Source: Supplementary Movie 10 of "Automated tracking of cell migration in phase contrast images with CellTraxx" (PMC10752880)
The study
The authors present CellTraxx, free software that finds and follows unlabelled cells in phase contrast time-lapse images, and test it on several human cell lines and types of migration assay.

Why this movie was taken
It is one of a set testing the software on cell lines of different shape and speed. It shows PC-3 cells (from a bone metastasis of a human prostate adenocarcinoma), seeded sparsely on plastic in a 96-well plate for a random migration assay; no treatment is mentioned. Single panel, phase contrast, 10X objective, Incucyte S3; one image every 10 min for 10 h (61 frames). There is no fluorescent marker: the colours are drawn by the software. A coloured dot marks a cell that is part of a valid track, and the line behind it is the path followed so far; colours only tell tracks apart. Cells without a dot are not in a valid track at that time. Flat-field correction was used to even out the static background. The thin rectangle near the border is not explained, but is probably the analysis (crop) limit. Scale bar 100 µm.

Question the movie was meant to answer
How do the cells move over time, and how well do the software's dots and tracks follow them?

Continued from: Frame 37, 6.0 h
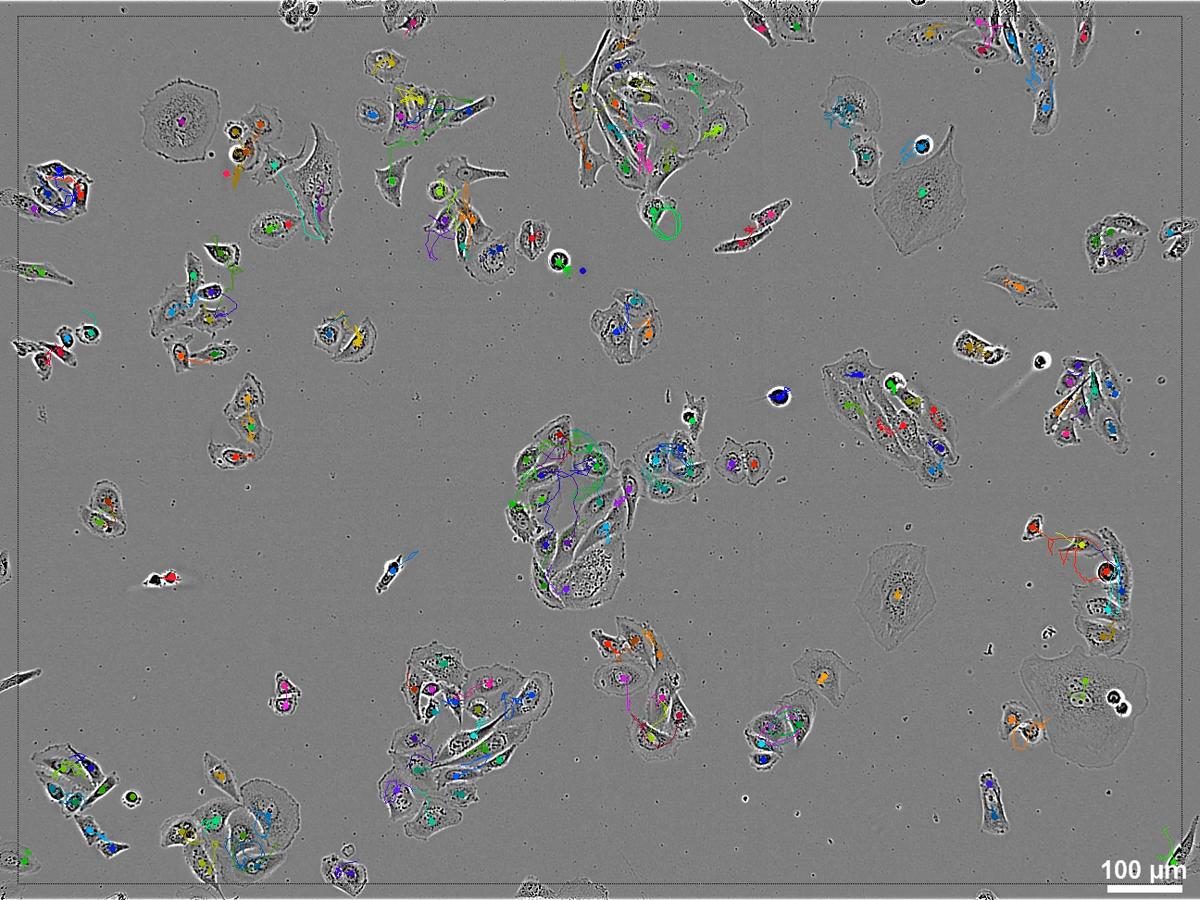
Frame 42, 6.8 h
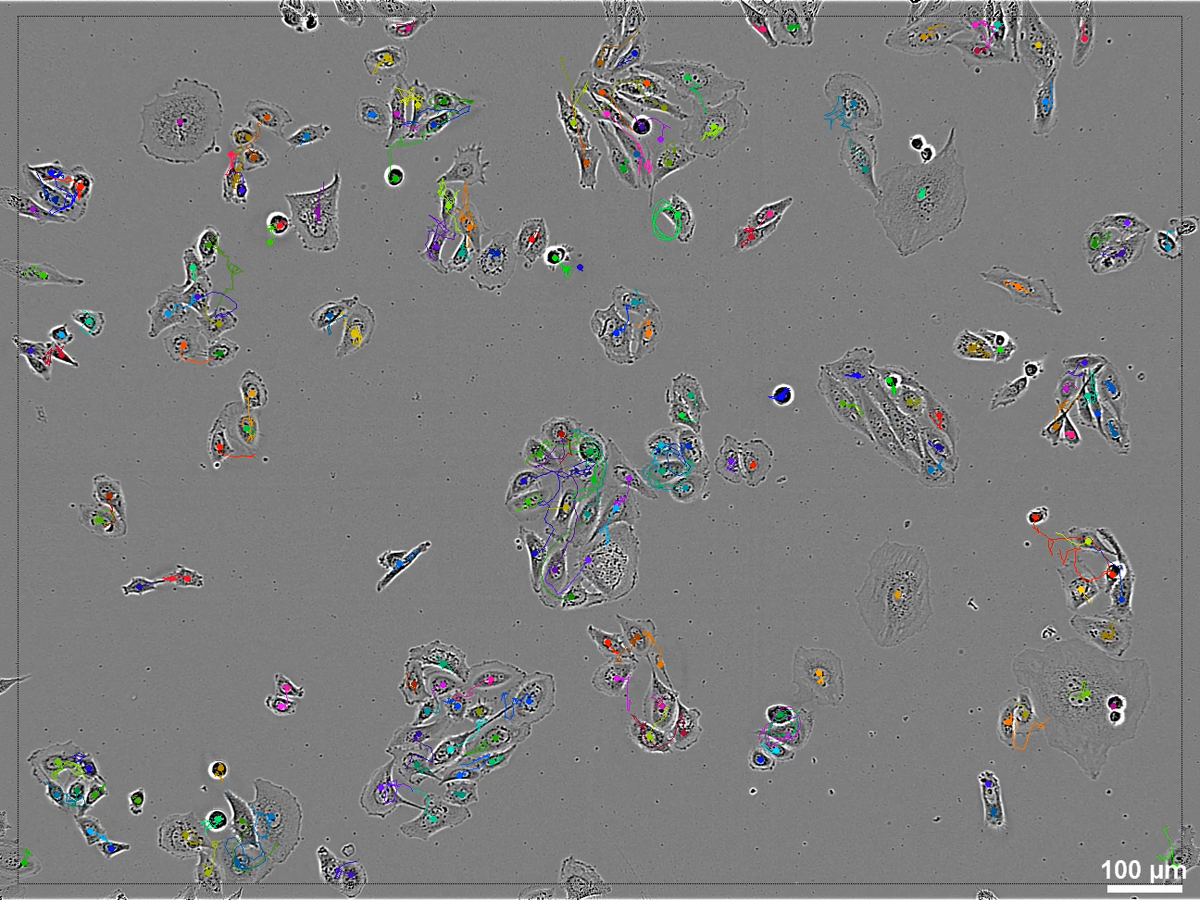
Division accounts for most of this interval. The shrunken bright sphere at right was alive and mitotic, not detached or dying as I suggested: it elongates from 6.3 h and resolves into a spindle and a rounder sister by 6.8 h. The sphere beside the upper-right giant cleaves by 6.7 h, and a sphere near the upper-left giant splits by 6.3 h. At least four others round up, including the upper-central wedge, which narrows and becomes spherical in about 20 min, and a flat cell below the upper-left giant, spherical by 6.5 h, probably as adhesions release before mitosis.

The upper-left giant at last begins to translocate: its rear edge lets go from 6.3 h and draws in by several tens of micrometres while its front holds, so the body shifts forward by contraction of the rear, probably through actomyosin. A small neighbour of this giant stretches away, frees its rear by 6.5 h and moves roughly 50 µm, but its original track is lost. In the central island, an outer cell crawls inward from 6.3 h and partly fills the gap, so the opening is reversible; lost contact there may free neighbours to move in.

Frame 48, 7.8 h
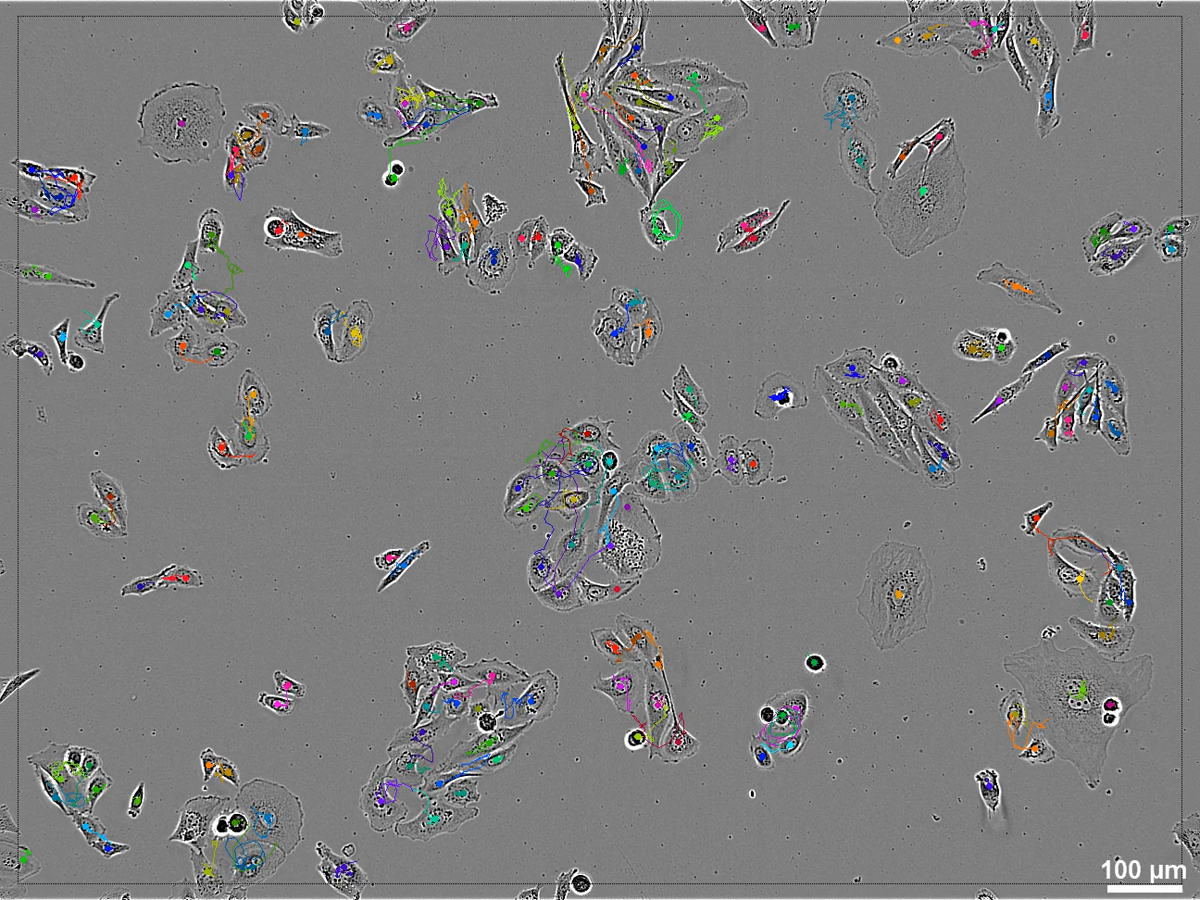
Cells keep passing through mitosis, and their daughters respread differently. At lower left, one sphere cleaves by 7.0 h and its pair flattens by 7.8 h; a second splits by 7.7 h, and the spindle touching it rounds up by 7.5 h. The sphere at upper left-centre divides by 7.7 h. Daughters beside the upper-right giant elongate along its edge, and the previously bright sphere's daughters at right become end-to-end spindles. A flat cell at lower centre becomes spherical between 7.5 and 7.8 h, probably entering mitosis. The sphere that left the right-central island spreads a skirt around a still-round body, which could be a hidden division or one cell respreading.

Two cells truly relocate. The upper-left giant finishes drawing in its rear by 7.3 h and lies compact against the sphere below it, its body now more than 100 µm from where it began. The star-shaped cell at upper centre crawls roughly 60–70 µm toward the cluster below while narrowing, probably by protrusion ahead and contraction behind; it carries no dot, so the software misses it.

In the central island, an outer cell thins to an arc by 7.3 h and rounds by 7.5 h. The granular giant then spreads alongside, perhaps using the freed substrate.

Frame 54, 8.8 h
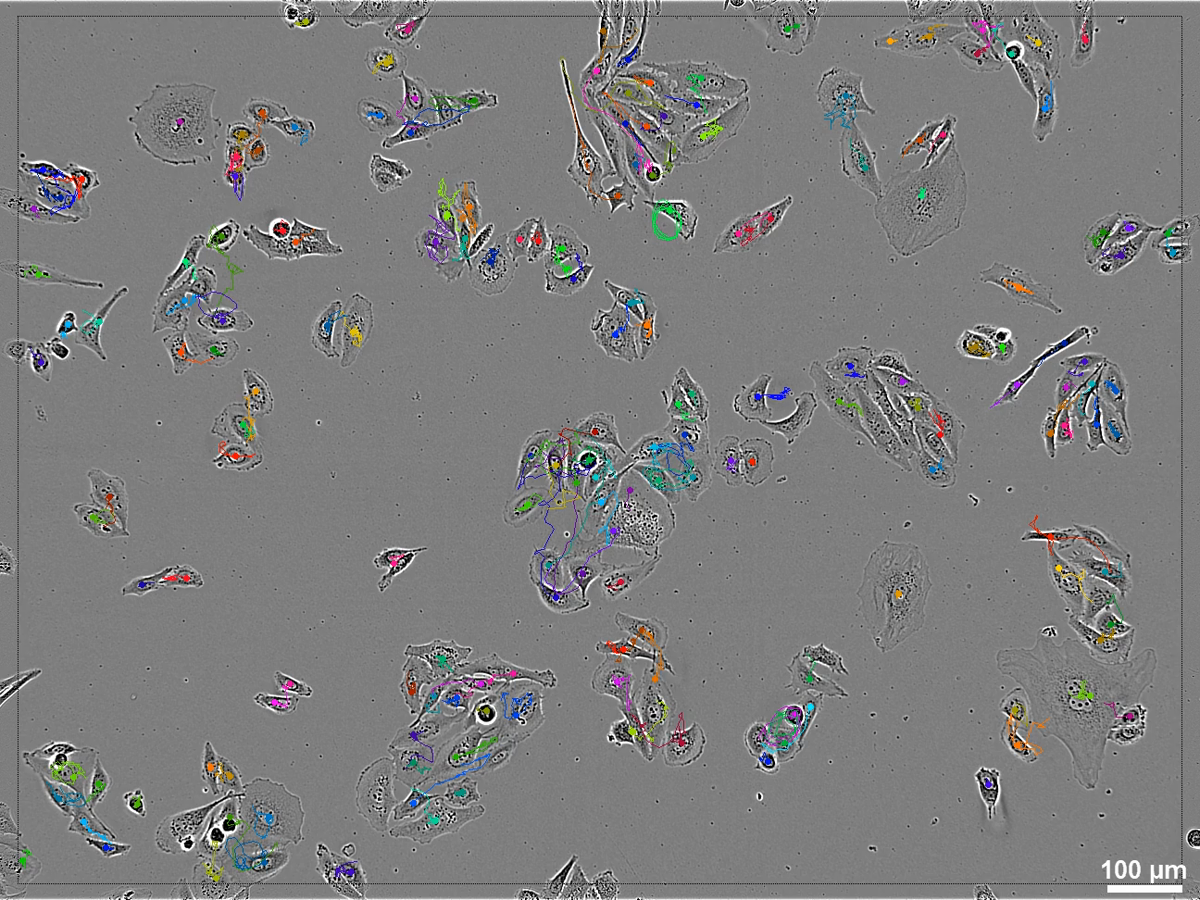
Mitosis still sets the pace, and respreading makes hidden divisions visible. The flattened cell right of the central island proves to be two: a rounded cell appears beside it at 8.0 h and two flat cells separate by 8.8 h, so its division was hidden under a round sister. The lone lower-central sphere cleaves by 8.3 h, and its daughters are flattening by 8.7 h, probably as integrin adhesions re-form. In the central island one sphere splits at about 8.3 h while its neighbour, round by 8.2 h, remains spherical. New spheres appear in the upper-central and upper-right groups, and one partner of the rotating lower-right doublet rounds by 8.5 h. The sphere in the lower island stays round for the whole hour, so mitotic delay is possible.

Two small round cells that have sat on the lower-right giant since the start finally spread. As the giant's side margin draws in they come to its edge by 8.5 h, and flatten one after the other on bare plastic at 8.7 and 8.8 h. The giant's upper surface probably offers little to grip, and plastic restores their adhesion.

At the left margin of the upper-central island, a long cell gathers its body at its lower end and leaves a thin tail attached, so rear release probably limits its advance. Two spindles left of centre draw together, and only one keeps its dot.

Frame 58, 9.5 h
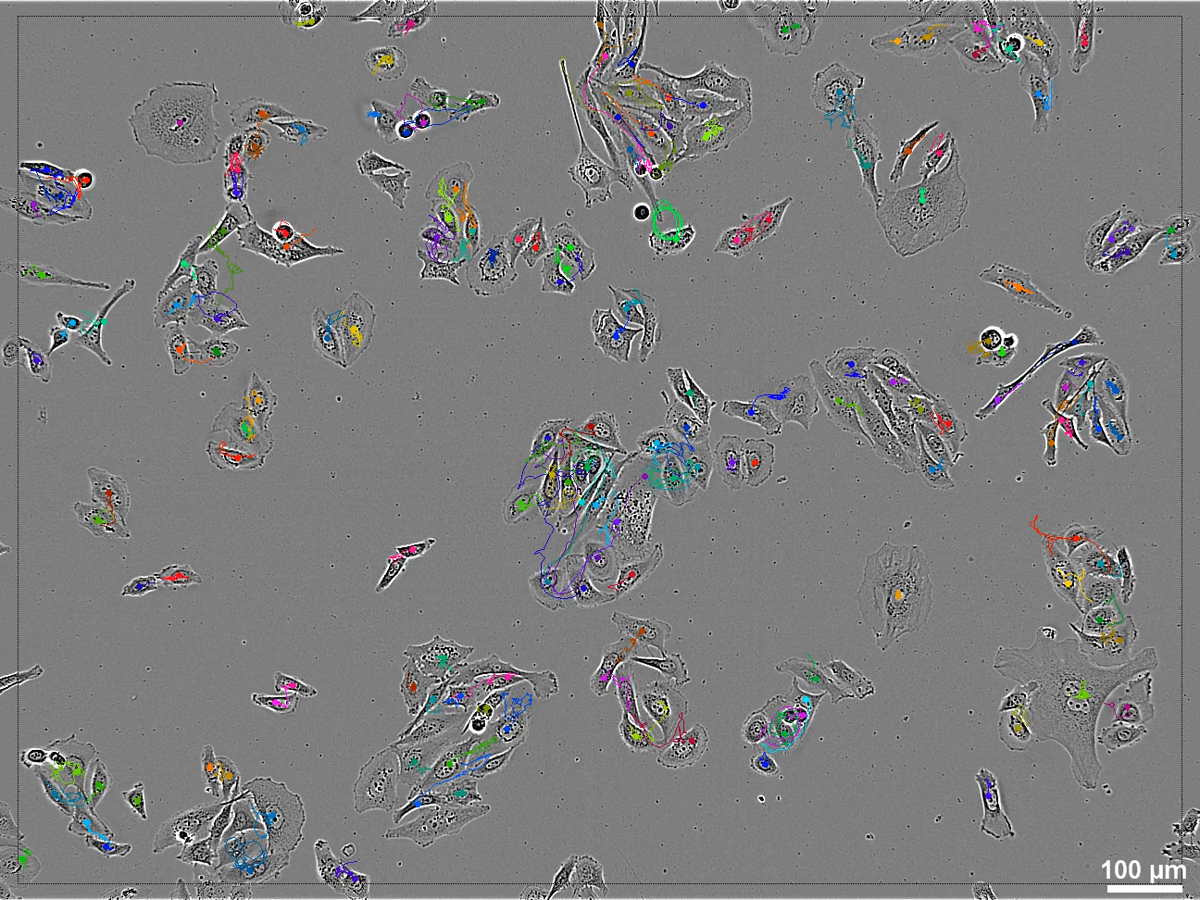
Mitosis still dominates, and the delayed sphere in the lower island finally appears to cleave by 9.5 h, about 1.7 h after rounding, so a prolonged mitosis now fits better than permanent arrest. The central-island sphere splits by about 9.2 h and its daughters flatten among their neighbours by 9.5 h, while the upper-central one resolves into two small round cells. Other cells round up: a small cell below that group by 9.3 h, and one at right beside a small bright sphere, probably entering mitosis. At upper left-centre two touching spheres are neighbours rather than new daughters, since one rounds by 9.2 h and the other only at 9.5 h. The sphere on the upper-left giant has now been round for 3 h without dividing, so it is delayed still longer.

The granular giant pulls in its outer edge, mostly between 9.3 and 9.5 h, so its earlier spread was reversible, probably under actomyosin contraction. Its dots lie near the margin, so its paths poorly represent the body. Two curved cells right of the central island, the sisters of the earlier hidden division, separate by 9.0 h and touch again soon after, showing labile contact. The upper-central cell's tail stays anchored, still limiting its advance.

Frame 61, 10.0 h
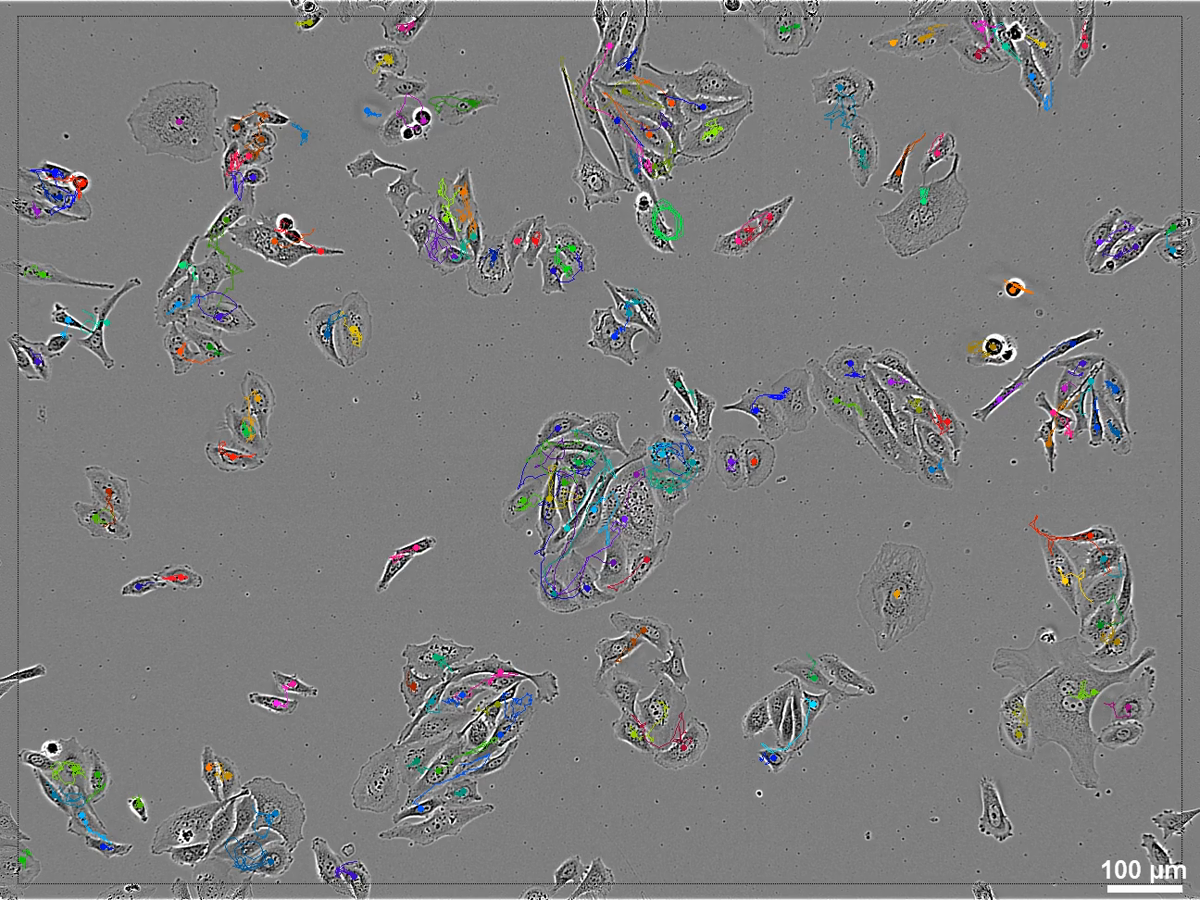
Cells are still cycling through mitosis as the movie ends. The delayed sphere in the lower island did divide: two dark round daughters are clear at 9.7 h and flatten between their neighbours by 10.0 h, so arrest is ruled out. The upper-central daughters also spread. The sphere on the upper-left giant resolves into two rounded bodies by 10.0 h after staying round for more than 3 h, the longest rounding seen here; with no nuclear marker a completed division is likely but not proven. Above the far-right spindles, an isolated flat cell becomes spherical within one 10-min step (by 9.8 h), probably entering mitosis.

The rotating lower-right doublet stops turning because one partner has divided: the cell that was round since about 8.5 h gives two dark daughters by 9.7 h, and at 9.8 h they flatten as narrow cells side by side next to the other partner. Both of the pair's dots vanish, so division again ends tracks.

At upper left-centre the two sisters born at 7.7 h pull apart, again fitting weak cohesion, while the first of the neighbouring spheres cleaves. The upper-central cell spreads its body while its tail stays anchored. Motility remains mostly local, and tracking fails mainly where cells divide, round or overlap.

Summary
PC-3 cells on bare plastic alternate between spread, crawling states and mitotic rounding. Known mechanisms probably apply: actin-driven protrusion, integrin adhesion and actomyosin contraction at the rear, with adhesion loss and cortical tension rounding the cell before division. Division runs throughout. Several spheres cleave within the first 1.5 h, new ones keep forming, often within 10–20 min, and daughters flatten over tens of minutes to hours, sometimes one beneath a sister that is still round. By 10.0 h the islands are more crowded.

Crawling is mostly local and without a common direction, as expected without a gradient. Contacts are changeable: the central island opens a gap around 5.3–6.0 h, which neighbours later fill, and two doublets spin in place for hours, one until a partner crawls off (5.0 h), the other until a partner divides (9.7 h).

Giants differ. The right-central one stays put for 10 h. The upper-left lobed giant frees its tail by 4.2 h, then draws in its rear at 6.3–7.3 h and ends up more than 100 µm from its start.

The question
The movie answers this partly. Most cells travel little and turn often, with a few longer excursions. Dots that persist for at least 9 h step at about 20 µm/h on average yet end a median of only about 27 µm from where they began. Isolated, compact or stationary cells are followed well, including the right-central giant, whose dot stays on its body, and many sister pairs at 10.0 h.

Tracking weakens where cells divide, round, overlap or spread very wide. At 5.3 h the elongated giant's dot sits near one end, and another dot is left on a strand after its cell has crawled away. Long tangled paths in the central island (5.3–10.0 h) mix crawling, division shifts and possibly identity swaps. Several clearly spread cells at 10.0 h, such as two star-shaped ones at upper left-centre, carry no dot. Without manual tracks, accuracy cannot be quantified here.

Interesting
1. One large sphere divides into three at 1.3 h, and two of the three merge into one granular giant by 2.8 h that persists to the end. This looks like multipolar mitosis followed by failed cytokinesis or fusion, a route to the multinucleate giants known in PC-3 sublines (PMC4633180). Confidence is high for the three-way split, moderate for merging and low for the cause. Histone, centrosome and membrane labels would test it.

2. Two round cells stay poorly spread on the lower-right giant for 8.5 h, then flatten within about 20 min at 8.7–8.8 h once its margin has drawn in and they reach plastic. The giant's surface may resist spreading. Confidence is high for the sequence and moderate for the cause. Confocal imaging with membrane and adhesion labels would show whether they sat on top.

3. Mitotic rounding varies, from about 30–60 min in many isolated cells to about 1.7 h in the lower-island sphere and more than 3 h in the one on the upper-left giant. A spindle-checkpoint delay or abnormal chromosome number is possible. Confidence is high for the timing and low for the cause. Histone and tubulin reporters, with checkpoint inhibition, would separate these. Sisters often stay together, as the pair born at 0.7 h does to the end, but others pull apart, so islands may be only partly clonal.

